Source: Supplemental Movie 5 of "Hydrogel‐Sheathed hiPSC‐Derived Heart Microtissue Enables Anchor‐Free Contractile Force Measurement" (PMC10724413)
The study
The authors make long fibers with a microfluidic device. Each has a core of cardiomyocytes derived from human induced pluripotent stem cells (253G4 line) and human fibroblasts in collagen, inside a calcium alginate hydrogel sheath. Short cut pieces are used to estimate contractile force from how the sheath bends.

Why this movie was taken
It appears to belong to the comparison of culture media used to choose conditions for the fibers. It most likely shows fibers of 75:25 cardiomyocytes to normal human ventricular cardiac fibroblasts in FGM-3 medium on day 3; the companion movie shows MEM α medium. The match is unsure: the frames have no labels, and the MEM α movie or the day 36 macroscopic movie cannot be excluded. It is a single view that looks like phase contrast, with no fluorescent marker and no drug mentioned. Sheaths are designed to be about 200 µm wide and cores 50–100 µm. Frame interval and scale are not given.

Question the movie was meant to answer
Do the fibers in this medium show any movement of their own, and if so, where and in what pattern?

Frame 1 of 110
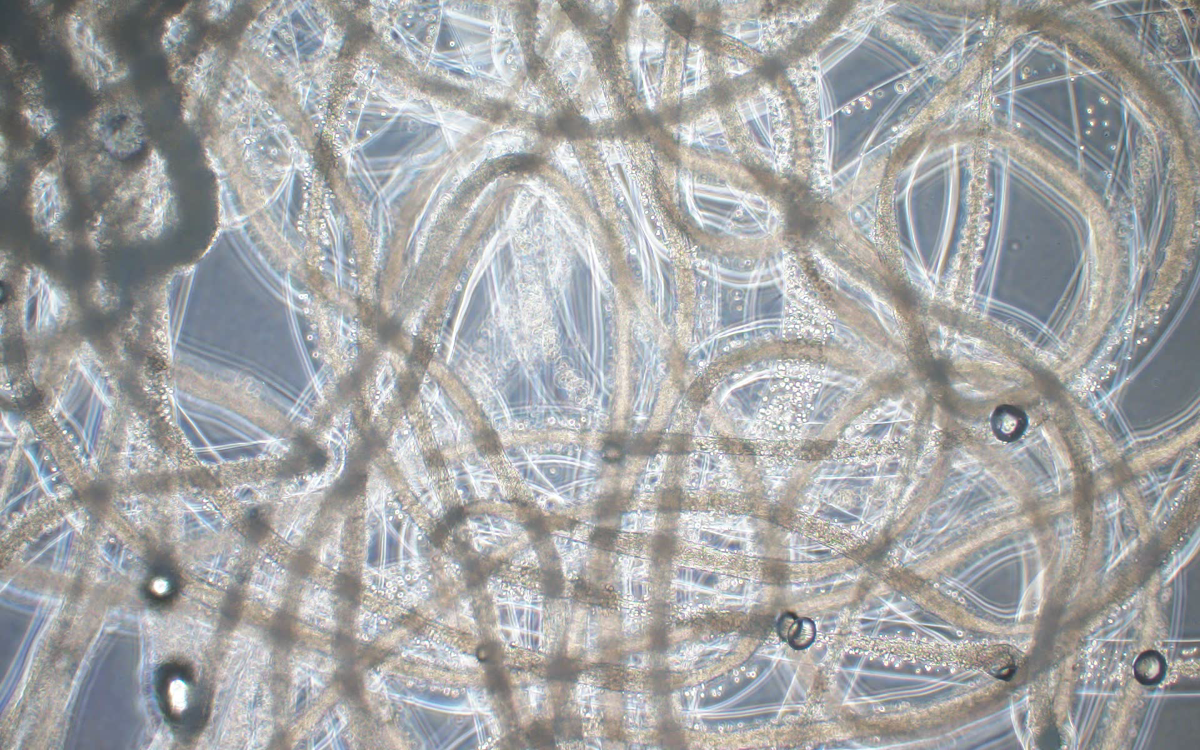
The tissue here is a tangle of long engineered heart fibers, each a core of human iPSC-derived cardiomyocytes and fibroblasts in collagen, enclosed in a calcium alginate sheath. In such tissues, fibroblasts pull on and compact the collagen, drawing the cells into a cord, while cardiomyocytes rebuild sarcomeres and make contacts with their neighbours. Immature iPSC cardiomyocytes typically fire without a pacemaker: each action potential admits calcium, myosin pulls on actin, and gap junctions carry excitation along the core. The soft sheath confines the cells yet should bend or shift when the core shortens. The movie asks whether these fibers beat unaided in this medium and, if so, whether they do so together or in separate stretches.

In this frame many cores are already continuous, dense cords following smooth loops, so the cells have probably packed closely enough to couple. Clear margins bounded by fine bright lines mark the nearly transparent alginate. Small round, refractile cells line some cores and lie scattered in places; they are probably unincorporated or dying cells, though the image cannot establish viability. Darker nodes are mostly where cores cross and block more light, not contracted knots. A single frame cannot tell resting tissue from contracting tissue, so beating remains untested.

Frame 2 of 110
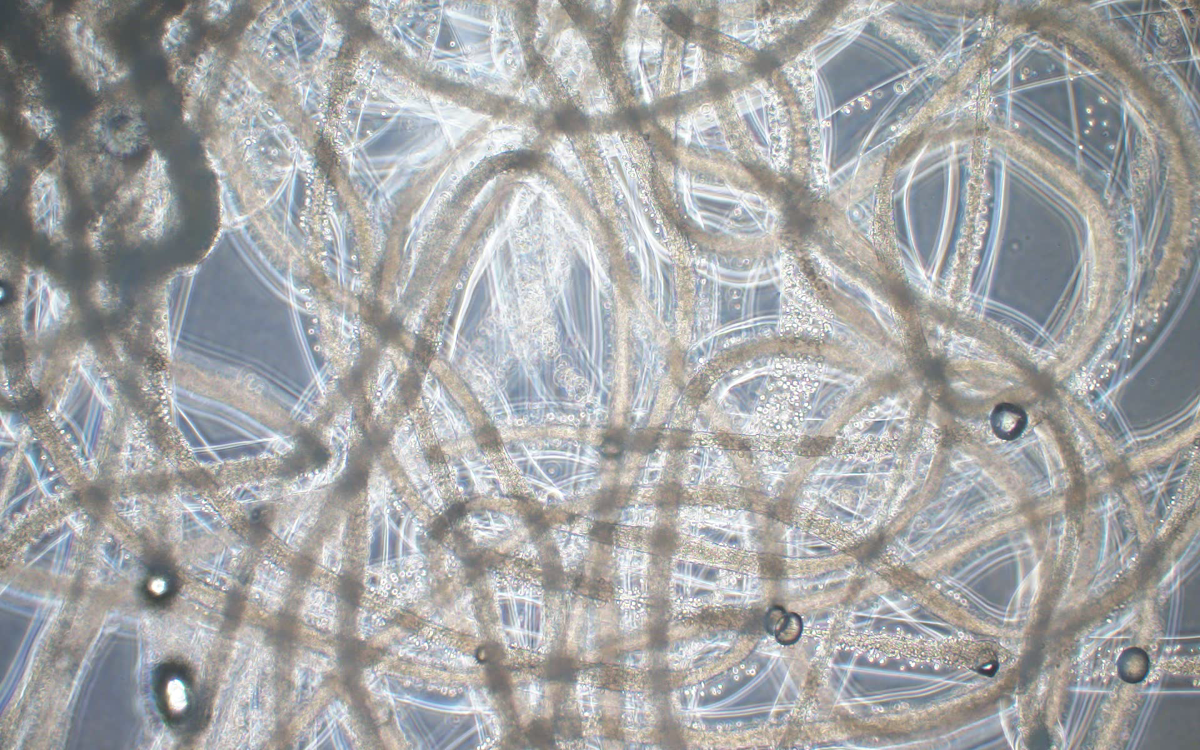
Part of the fiber network has shifted, an early sign that some cores may be shortening, though one step cannot establish a beat. The displacement is uneven. The far lower cords, on the side away from the dense dark clump, swing toward the clump by about half a core's width. The crossing above the central loop lifts away from the loop about a third as far, and the clump itself hardly moves. A stage shift would carry everything equally, so it cannot explain this. So many cords jump at once that a short stretch of recording may be missing here, and the apparent speed cannot be trusted.

If cardiomyocytes are responsible, sarcomere shortening in one or more coupled cores would bend their sheaths and tug on touching neighbours, so the fibers that move most need not be those contracting. Gas bubbles among the moving cords shift the same way, however, so drifting medium or passively floating fibers could also explain it. A return to the starting position, repeated rhythmically, would favour beating over drift.

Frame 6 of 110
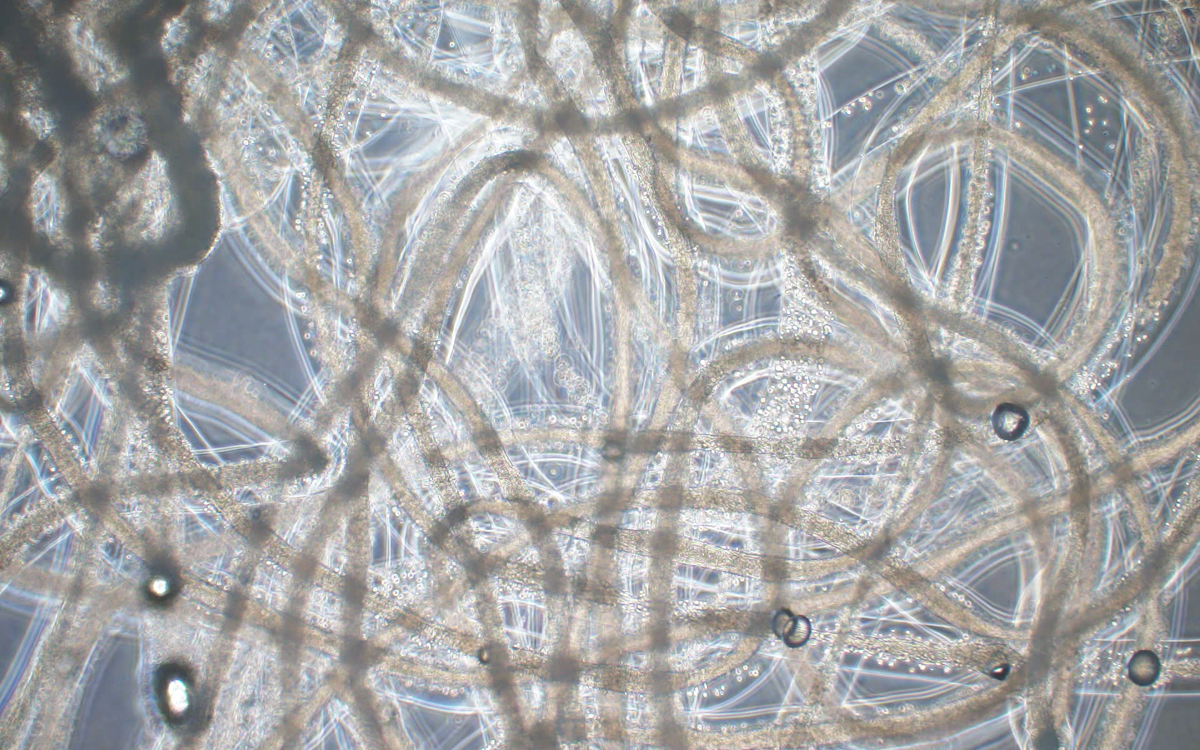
The far lower fibers have now reversed direction, which fits relaxation after a pull and argues against steady drift. Their cords stay displaced toward the dark clump for a frame, then swing about two thirds of the way back over the last three steps. The crossing above the central loop stays lifted about a frame longer, then starts to sink, so the upper network is not simply a fixed anchor. Cords just below the clump begin to slide inward, away from the clump side, at the end of the interval.

If cardiomyocytes drive this, calcium is probably being pumped back into the sarcoplasmic reticulum and out of the cells, myosin is releasing actin, and the bent alginate and stretched collagen are recoiling. Gas bubbles among the lower cords still travel with them, so sloshing medium could produce the same swing. Different regions turning at different times is less like one slosh through the dish. No individual core shows clear shortening, so the source remains unlocated, and one reversal does not establish a rhythm.

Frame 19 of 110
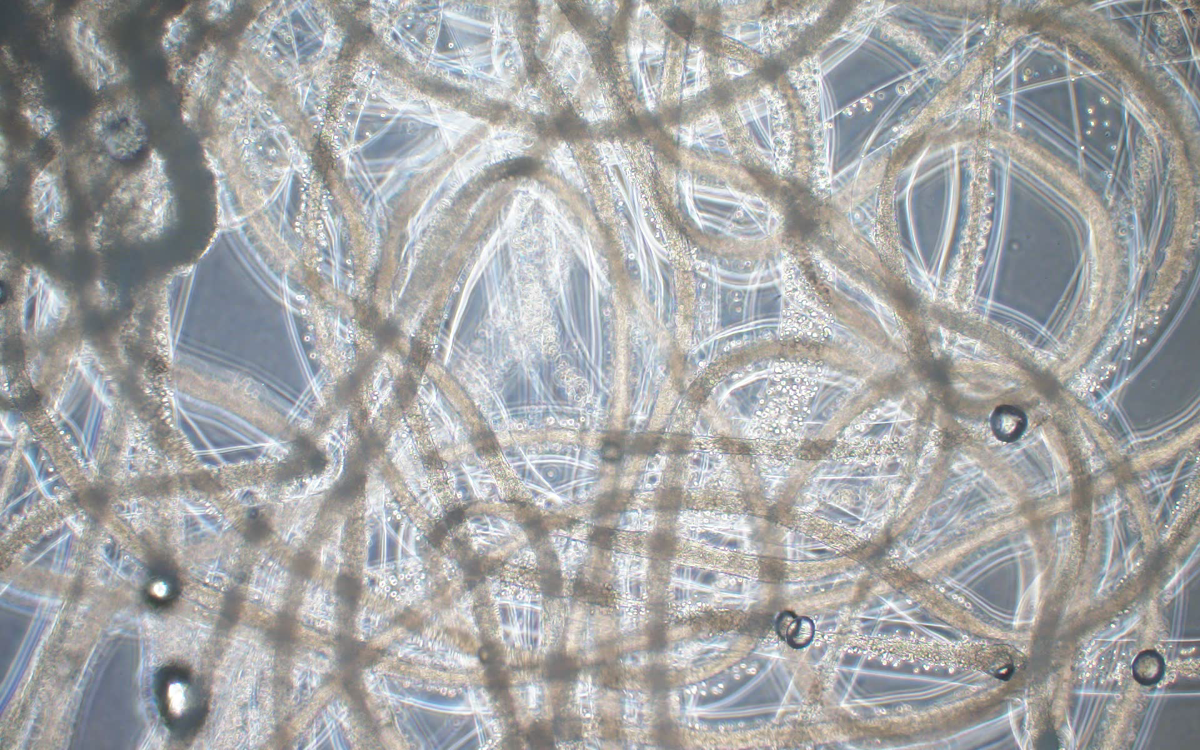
A second pull now begins, this time around the central loop. The far lower cords finish their return by about frame 9. Near frame 10 the strands flanking the loop jerk toward the clump and ease back over about five frames, small but twitch-like. The network then lies nearly still until the last two steps, when the loop's crown dips toward its open centre and strands in the limb nearer the dark clump shift against one another. The crossing above hardly moves, and the lower cords and the bubbles among them move much less than the crown.

A pause followed by a quick, local bend is what a cardiomyocyte twitch would produce: membrane potential drifts to threshold during the quiet phase, then calcium entry triggers release from internal stores and sarcomeres shorten. The different location suggests that separate stretches may contract at different times, which favours contraction over medium sloshing throughout the dish. Tilting or a depth change of the loop could still mimic shortening, and no recovery is visible yet.

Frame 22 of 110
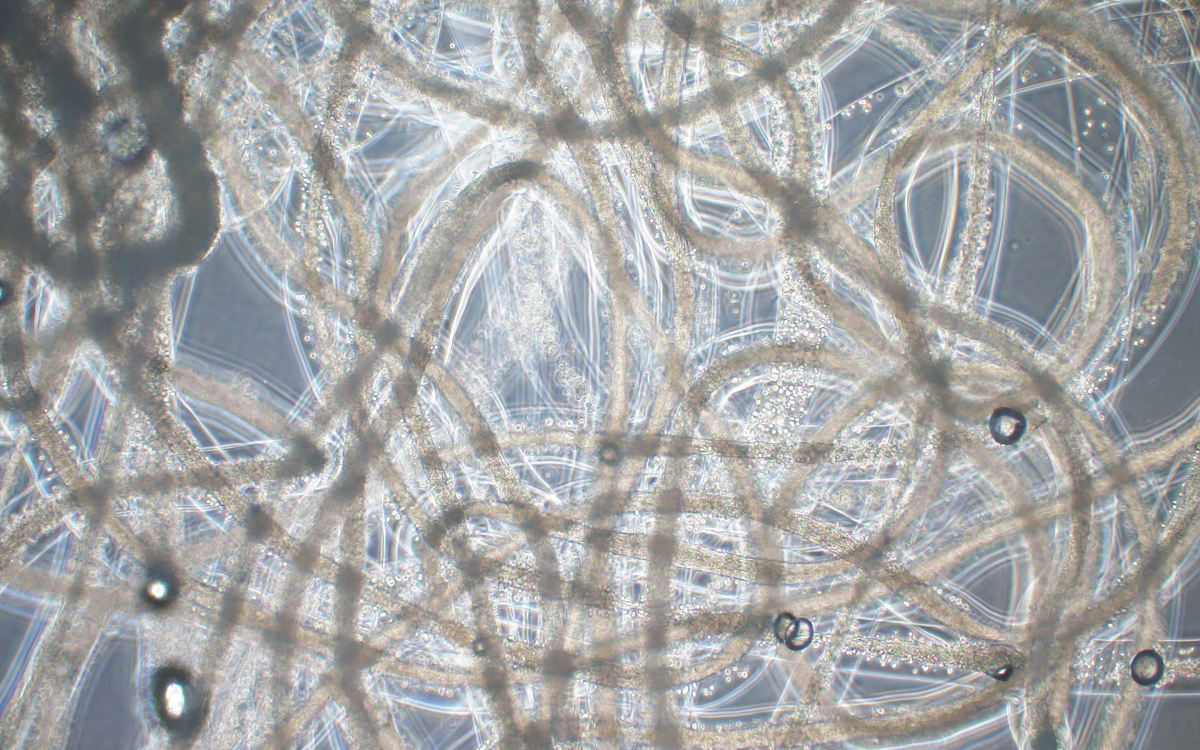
The pull that began at the central loop has now reached a long lower cord that curves from beneath the dark clump toward the small bubble. Its near part shifts up and inward while the small bubble rises and moves toward the clump, mostly in the first two steps and about one frame behind the loop's crown. The crown keeps sinking more slowly, to about a third of its core's width, so the contraction is still building to its peak rather than resting on a plateau.

Two ends of a cord moving toward each other are hard to get from a common drift and fit shortening between them, although the bubble may not be attached to the core. The large bubbles nearby barely move, which further weakens my sloshing explanation. A fast onset that slows is what myosin would produce as rising force meets bent alginate and stretched collagen. The lower cord could be firing late through coupled cells, or simply being dragged by touching sheaths; these frames cannot separate the two. Relaxation has not yet appeared.

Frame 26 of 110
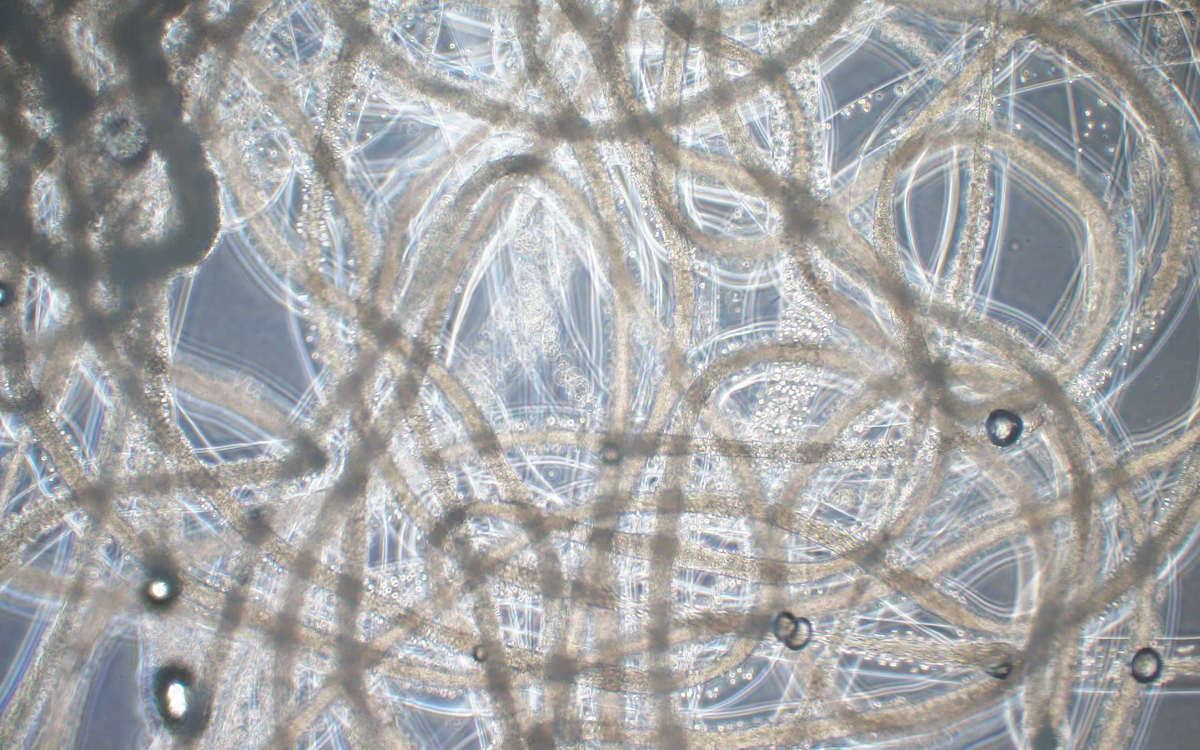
The central loop's pull is now letting go gradually, just as the lower cords farthest from the dark clump start a fast movement of their own. The crown rises a little at every step from frame 23, recovering more than half its dip by the end. The small bubble among the lower cords starts down a frame or two later, moving the opposite way. That separation fits recoil of the alginate and collagen as calcium is cleared and cross-bridges detach.

In the last step the blunt-ended core and its neighbours in the far lower group move slightly toward the clump, the direction of the first pull. The cells in that core smear into streaks along its length, so it is moving fast within a single exposure, as a twitch upstroke would. Cords beside the loop's clump-side limb begin to shift in the same step. Relaxation in one place alongside a possible new contraction in others favours separate, unsynchronised stretches over one coupled network. Still, bubbles near the moving cords shift a little too, and the loop's release could itself be tugging on those cords.

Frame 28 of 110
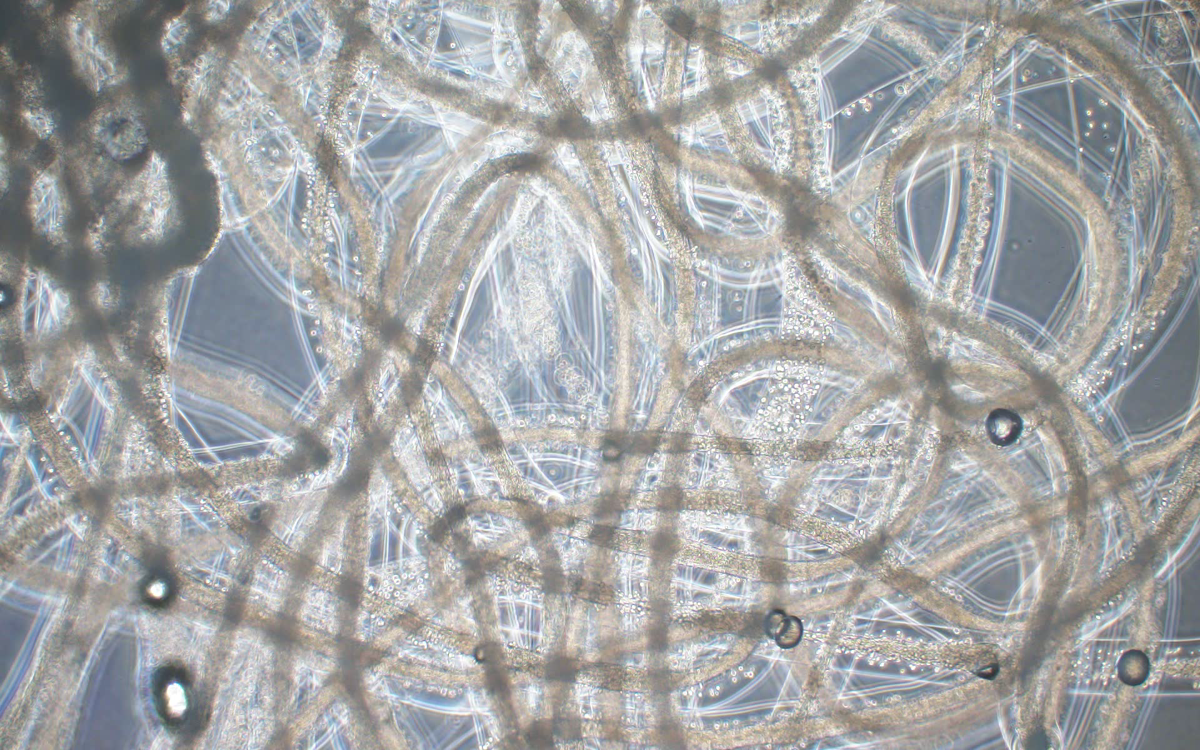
The cords in the far lower group nearly complete a second contraction here. Their blunt-ended core swings toward the dark clump by almost half its width, covering most of the distance in the first step and slowing in the second. That profile fits a twitch: calcium release recruits myosin quickly, then shortening slows as the bent alginate and stretched collagen resist. The direction matches the first pull, the first hint of a repeating beat, although two pulls cannot establish a rhythm.

In the same two steps, cords beside the loop's clump-side limb move up and away from the clump. The loop's crown only creeps through the end of its release, so recoil of the loop is unlikely to drive them. These cords and the far lower group, well apart in the network, move toward each other at the same time. A core running between them or shared excitation could explain that, as could tugging through the sheaths.

Bubbles among the far lower cords travel about as far as the core, while one beside the upper crossings barely moves. Any medium flow is therefore local, perhaps driven by the fibers. The firing core cannot be resolved.

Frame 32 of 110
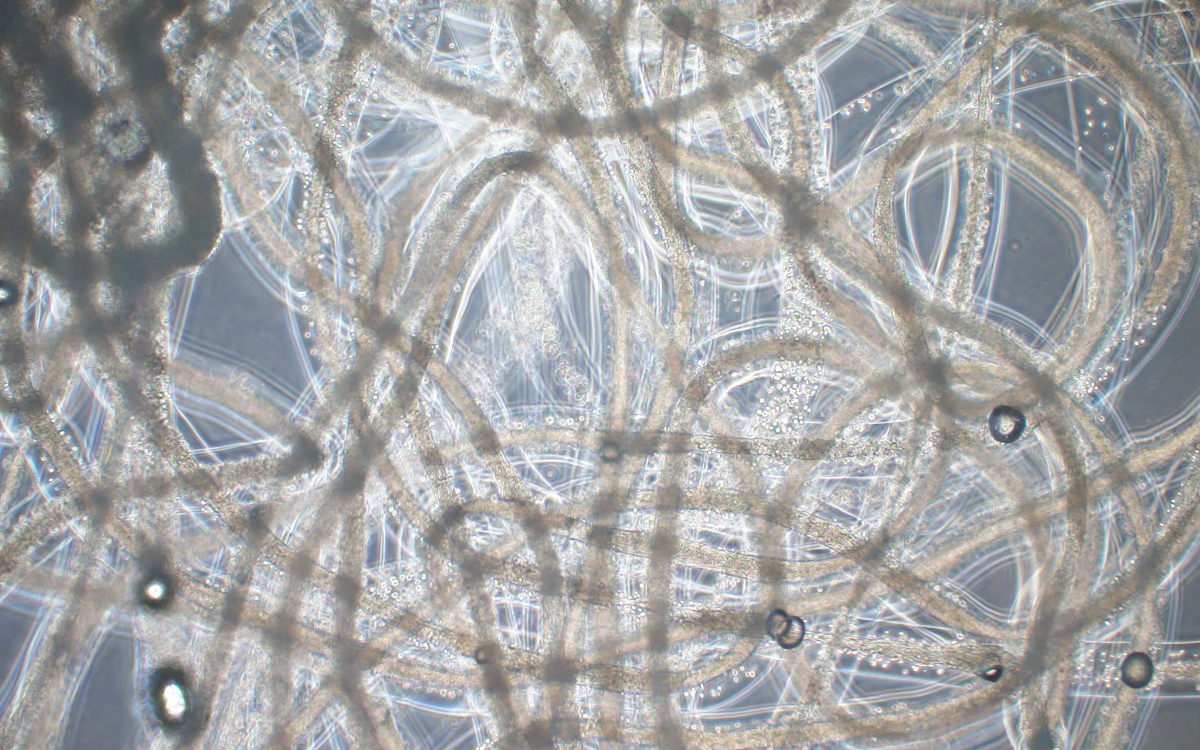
The far lower cords now seem to relax, which would make this their second pull-and-release cycle. The blunt-ended core and neighbouring bubbles stay drawn toward the dark clump until frame 30, then move back away from it over the last two steps. The core's cells smear again along its length, as expected of rapid recoil. The first cycle also had a pull, a brief turn and a fast return, so the match strengthens the case for a recurring cardiomyocyte beat. Near the peak, calcium probably stays high enough to keep cross-bridges cycling. As it is pumped away, the bent alginate and stretched collagen spring back.

The cords beside the loop's clump-side limb return at the same time, so they share this whole cycle with the far group. The loop's crown stays raised. In the last step the crossing above it lifts away from the loop, as it did at the start of the movie, which could be a third site beginning its own pull. Two cycles still cannot prove a regular rhythm, and passive dragging between touching sheaths remains possible.

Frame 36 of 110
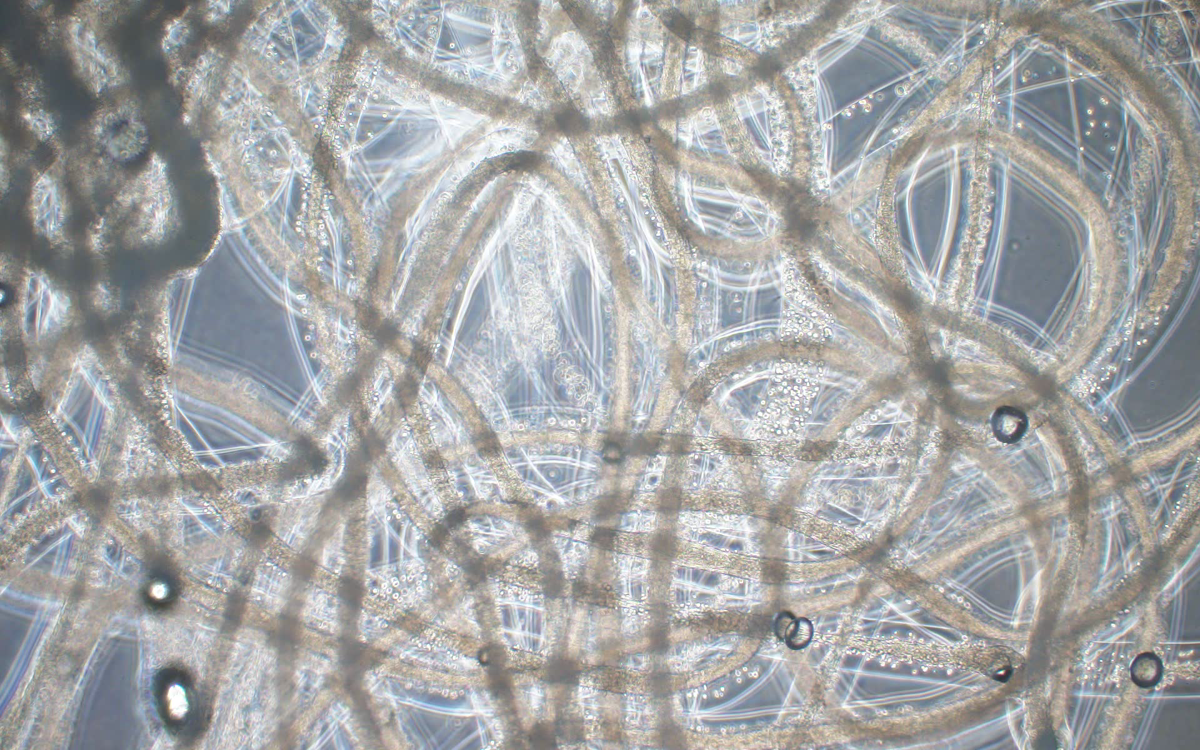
The far lower cords are finishing their second release while the crossing above the central loop holds a pull of its own and cords below the dark clump begin another. In the far group, the bubbles keep moving away from the clump, most in the first step and then more slowly. This is the tapering tail expected as the last cross-bridges detach and alginate and collagen creep back to their resting shape.

The crossing rises until about frame 35, then starts to sink, repeating the lift and return seen at the start. The cords below the clump stay almost still, then slide inward from the clump side in the last step, with some blur. Their movement follows the crossing's lift by about four frames, the same order and delay as in the first cycle, so excitation or a tug may pass from one to the other. The loop's crown has not dipped, so these cords are unlikely to be dragged by its contraction. One step cannot exclude delayed recoil or an unseen neighbour; a hold and return would support a twitch.

